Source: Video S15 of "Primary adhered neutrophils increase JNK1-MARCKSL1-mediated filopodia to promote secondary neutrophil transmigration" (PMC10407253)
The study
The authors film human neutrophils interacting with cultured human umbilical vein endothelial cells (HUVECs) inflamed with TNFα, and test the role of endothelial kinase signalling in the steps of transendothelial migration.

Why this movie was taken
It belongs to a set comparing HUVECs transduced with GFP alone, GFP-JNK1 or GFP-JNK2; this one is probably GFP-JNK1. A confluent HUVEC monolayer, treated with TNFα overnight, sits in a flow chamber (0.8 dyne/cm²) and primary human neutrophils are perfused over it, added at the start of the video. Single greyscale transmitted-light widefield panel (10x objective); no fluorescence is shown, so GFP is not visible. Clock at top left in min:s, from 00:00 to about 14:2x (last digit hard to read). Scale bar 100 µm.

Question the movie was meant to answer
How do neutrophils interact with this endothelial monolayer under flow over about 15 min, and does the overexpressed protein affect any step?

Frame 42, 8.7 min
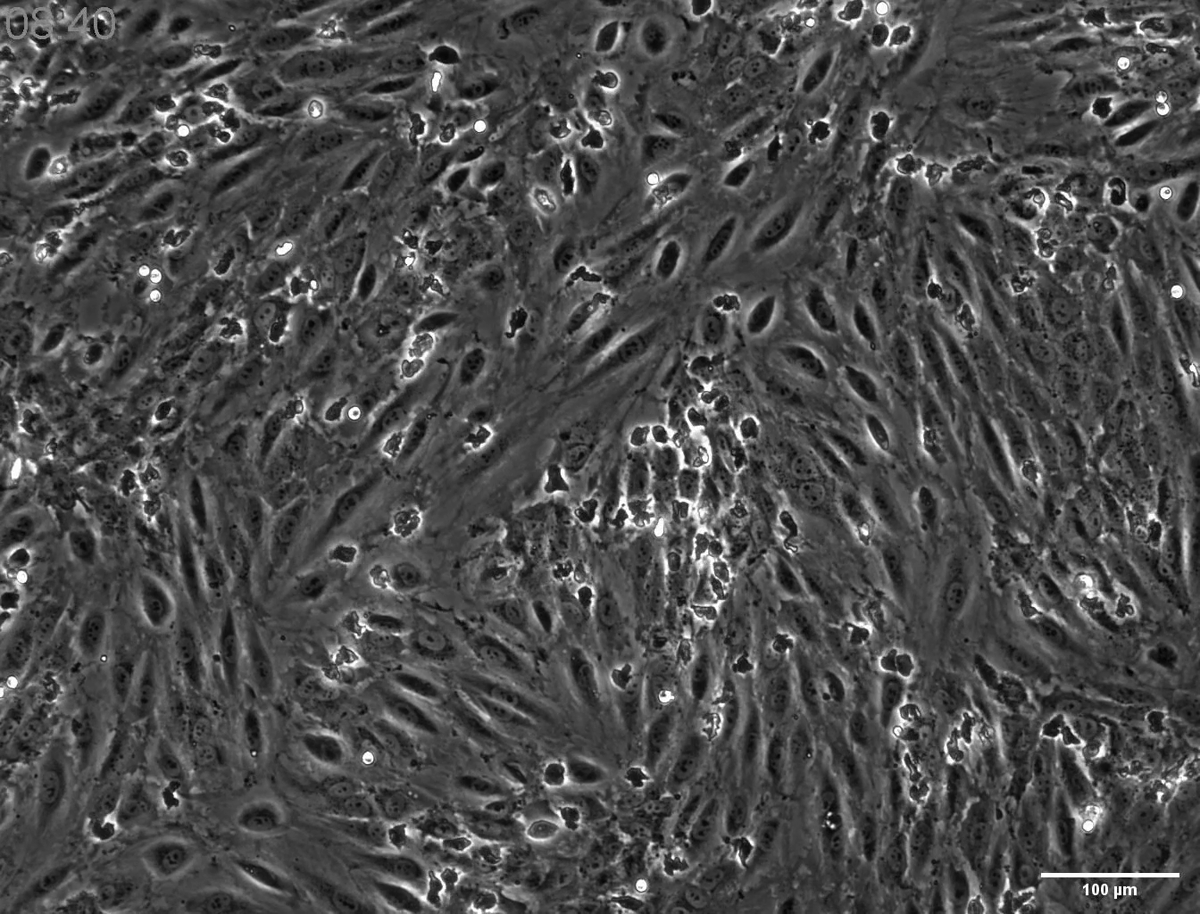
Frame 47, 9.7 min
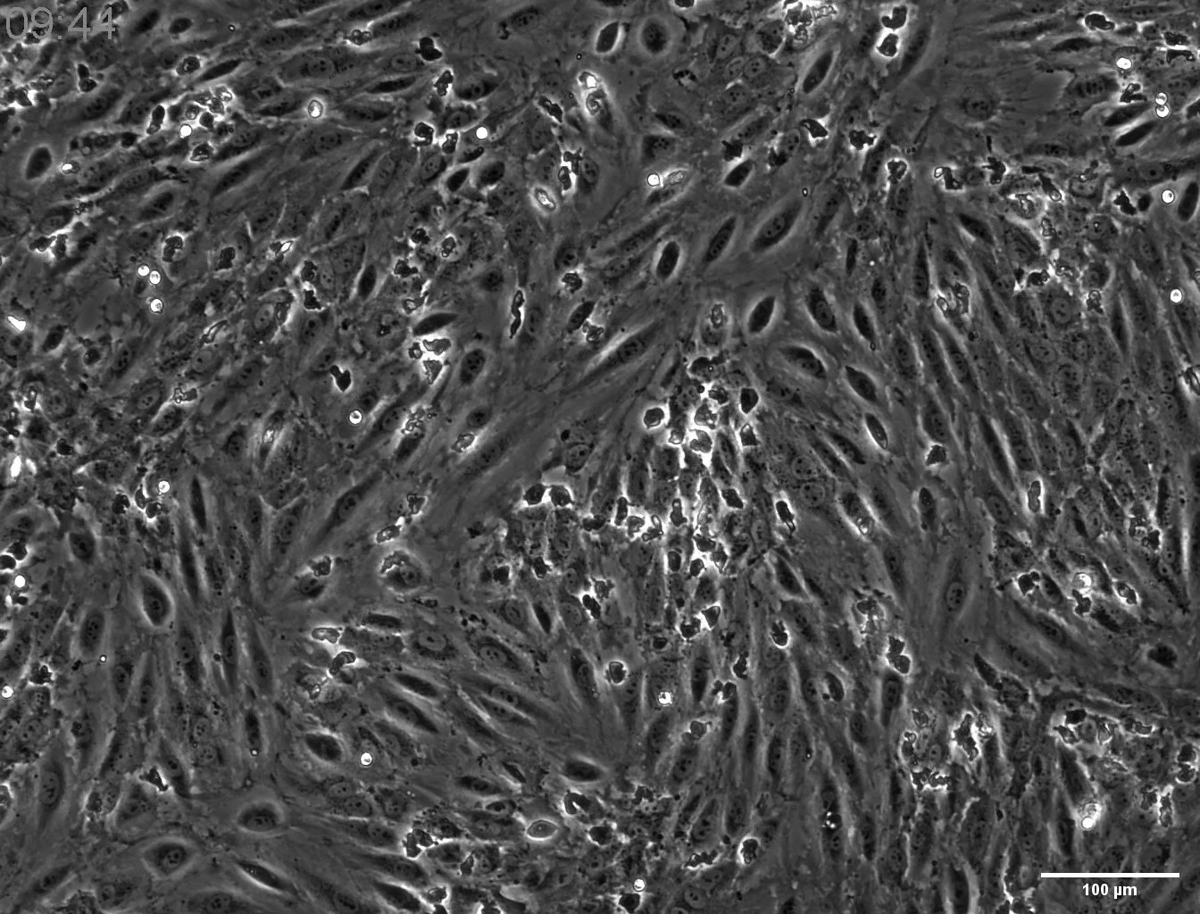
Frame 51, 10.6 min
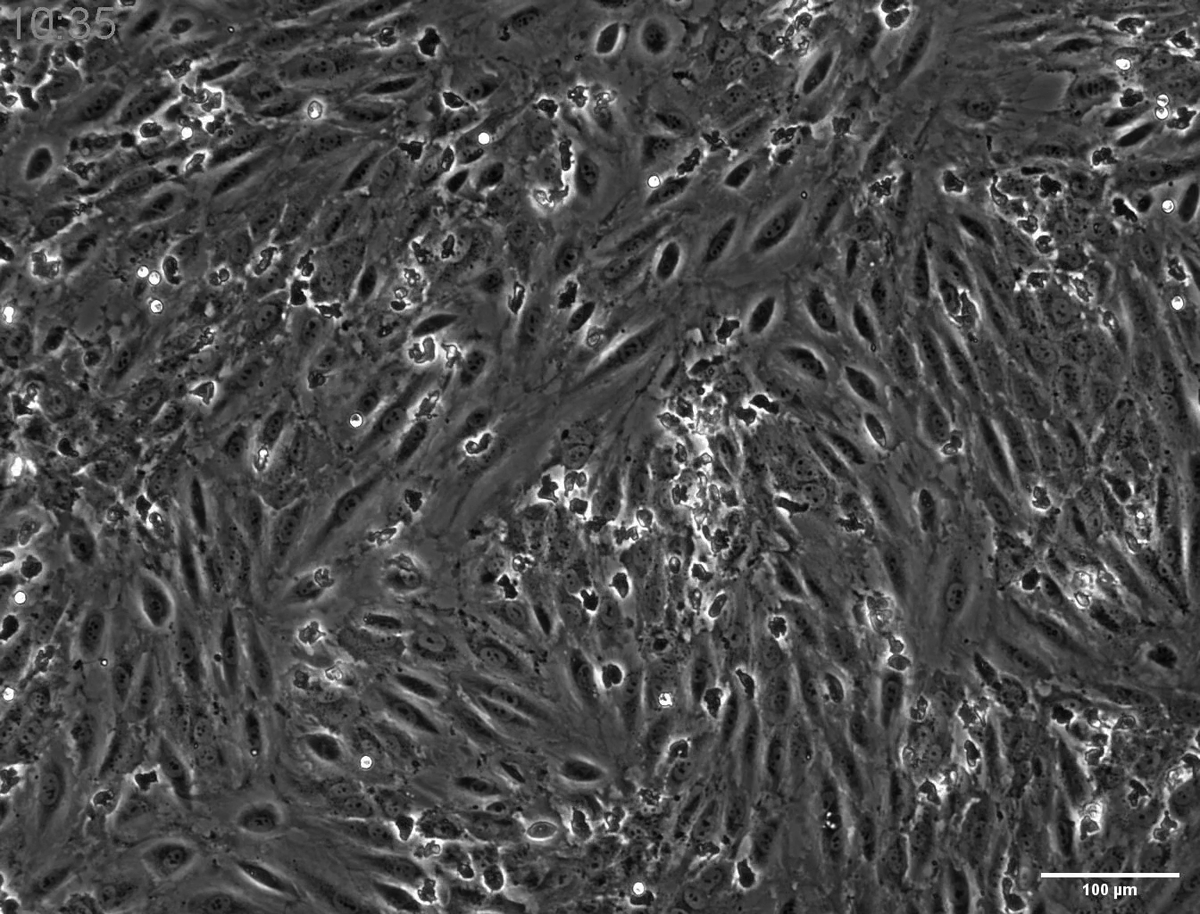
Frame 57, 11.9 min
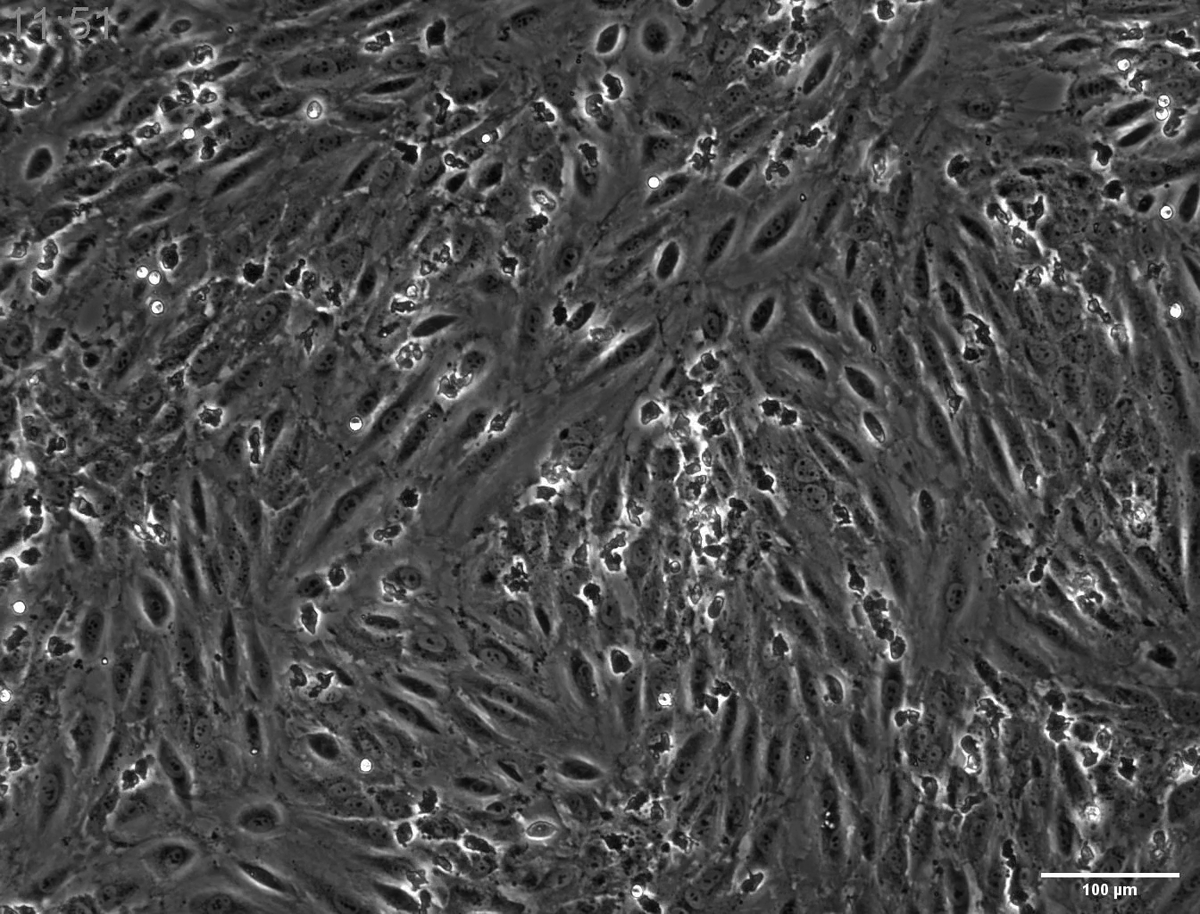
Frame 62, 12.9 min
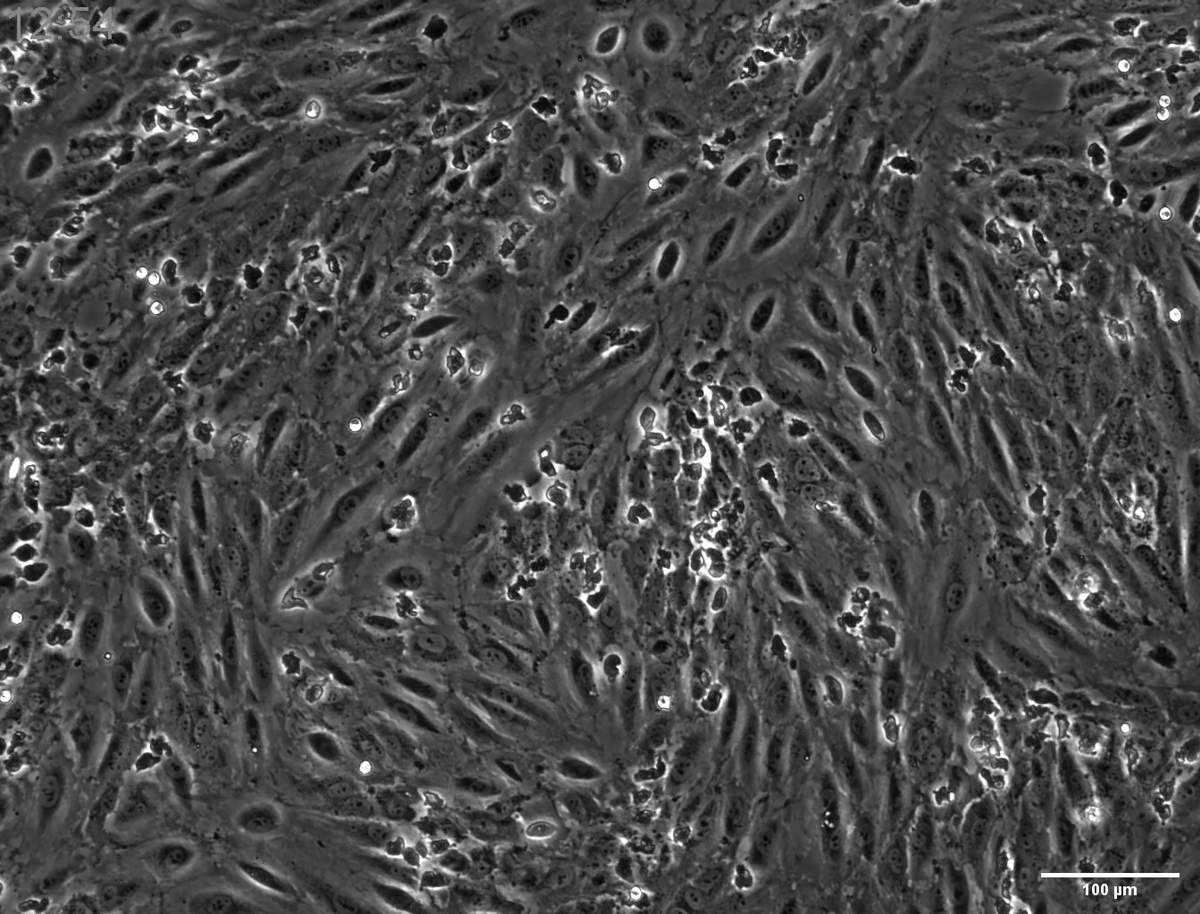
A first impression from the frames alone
A neutrophil rounds up from dark to refractile at the spot where an earlier dark neutrophil left a smooth patch. Seen: at about 8.0-9.7 min a dark neutrophil sits beside this nucleus next to a small, smooth, featureless patch, then glides off and leaves the patch behind. At 12.9 min another dark neutrophil shows a bright bead at what looks like the same place, within contact-sheet resolution. The bead becomes a full round refractile cell by 13.6 min and shrinks again by 14.4 min. My notes treated these as two unrelated events. Inference: an opening or thinned lamella left by one neutrophil may serve as a re-usable portal minutes later, including for exit back to the apical side (reverse transmigration). Known: neutrophil reverse migration and preferred exit sites have been described elsewhere. Alternatives are a cell that never crossed and simply rounded, or coincidence in a crowded area.

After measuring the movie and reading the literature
A white blood cell pops back up briefly
One neutrophil that looked as if it lay beneath the vessel-lining cells grew a bright bead at one fixed point, became fully round and bright for about half a minute, and then began to turn dark again at the same point, as if it had come up through the layer and started back down.

The first reader joined two things: a smooth patch left by a dark neutrophil at 8-10 min, and a neutrophil that turned from dark to bright at the same place at about 13 min. The second is real. The link fails.

Two patches lie here. The wedge the earlier neutrophil left is 18-19 µm from the bead, beyond a cell diameter, which meets the reader's own refutation test. A second, oval patch does lie within about 2 µm, but it formed at about 5 min, before any dark neutrophil reached it. It lasts at least to 10.6 min and then cannot be read. About 10% of the field is as close to some pale patch, and the two weaker events do not lie as close, so coincidence is not excluded.

The cell itself behaves oddly. At frames 60-61 a dark neutrophil pushes a lobe to the edge of the smooth sheet. A bead appears at frame 62, grows for four frames to the size and halo of an adhered cell, then shrinks as a dark crescent returns. With a neighbouring neutrophil cut out, the dark area still falls from 117 to 27 pixels and returns to 107, though not smoothly. Run backwards, this is how cells cross downwards in this movie: 23 of 24 randomly chosen bright-to-dark events show a bead giving way to a dark body. A strict detector found 78 such events and 1 reverse. No convincing case was found in four other flow movies, which have fewer crossings. Looser settings add two weaker dark-bright-dark cases here, one of which may be a squeeze past a ridge.

The best reading, about 55% likely, is a short, incomplete reverse transmigration of one cell. What is seen is a change of brightness and shape at a fixed point. That the cell was below and came above is inferred: there is no depth information, its earlier path is lost in an overlap, and the movie stops mid-return. Rounding up under the layer, or a cell that never crossed, remain possible. No cause, and no effect of the overexpressed protein, was tested.

The paper's text as searched, Figures 1 and 4 and the supplement do not report it. Reversal after partial or full crossing is known in mouse venules, and the paper I opened says it also occurs over cultured endothelium. This is a single new case of a known behaviour; only the apparent out-and-back at one point within 90 s is less ordinary, and it needs labelled junctions and z-stacks.

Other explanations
1. The cell stays under the endothelium or half in a gap and rounds up there: about 0.22. For: (592,81) turns bright and then dark on its other side. Against: fixed off-centre bead, halo like adhered cells. Not separable without z.
2. The cell was spread and dark on the apical side, never crossed, and retracted: about 0.18. For: no z-data, history not followed. Against: the apical crawlers viewed look bright or bright-filled with a dark outline.
3. New cell caught from flow: under 0.03. It grew over 4 frames from a dark cell, whereas arrivals viewed appear at full size.
4. Focus, saturation or drift artefact: under 0.02. Drift at most 1.8 px in sampled frames; cells beside it stay dark in the same frames.
5. Match between bead and oval is coincidence: not excluded (9-12% of the field); the two weaker transients lie 4-26 px and 29-44 px from any patch.

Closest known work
PMC8284598 (opened), nearest: defines neutrophil reverse TEM as retraction after partial or full TEM, then return to the lumen; filmed in mouse venules (about 20% of TEM events in aged mice); states it is seen in vitro with cultured ECs (citing Buckley 2006, which I did not open). Same: partial or full reversal. Differs: labelled junctions, full return to lumen. What is left as new here: only the apparent out-and-back at one point within about 90 s, in 1 unlabelled cell.
PMC4504024 (opened, a check, find-words gave no passage; abstract): abluminal-to-luminal migration through junctions in mice; same kind, other system.
PMC8437435 (opened): neutrophils cross under asymmetric junctional protrusions; passages read do not describe return.
PMC9827561 (opened): transmigration hotspots, same assay family; passages read do not describe return.
PMC12454053 (not opened, abstract): TNF-induced gap/JAIL cycling; a lead for what the oval might be.

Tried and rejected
Re-use of the patch left by the earlier neutrophil: wedge rejected on distance (18-19 µm), oval on timing. Flow arrival, drift, focus: rejected. Effect of the overexpressed kinase: not testable (1 clean event, fewer crossings elsewhere, unlabelled file). State of the oval at 10.6-12.9 min: not measurable. Tracing the cell back to its own first crossing: failed at frames 56-58. Counting dark bodies: failed (about 500, mostly endothelial structures), so no rate per neutrophil below the layer. Detector thresholds: with looser settings 2-7 reverse hits vs 77-122 forward in this movie; those viewed were apical cells, false links or the two weaker transients; edge hits were not viewed. The dark-area curve in a check was contaminated by a second cell and was redone.

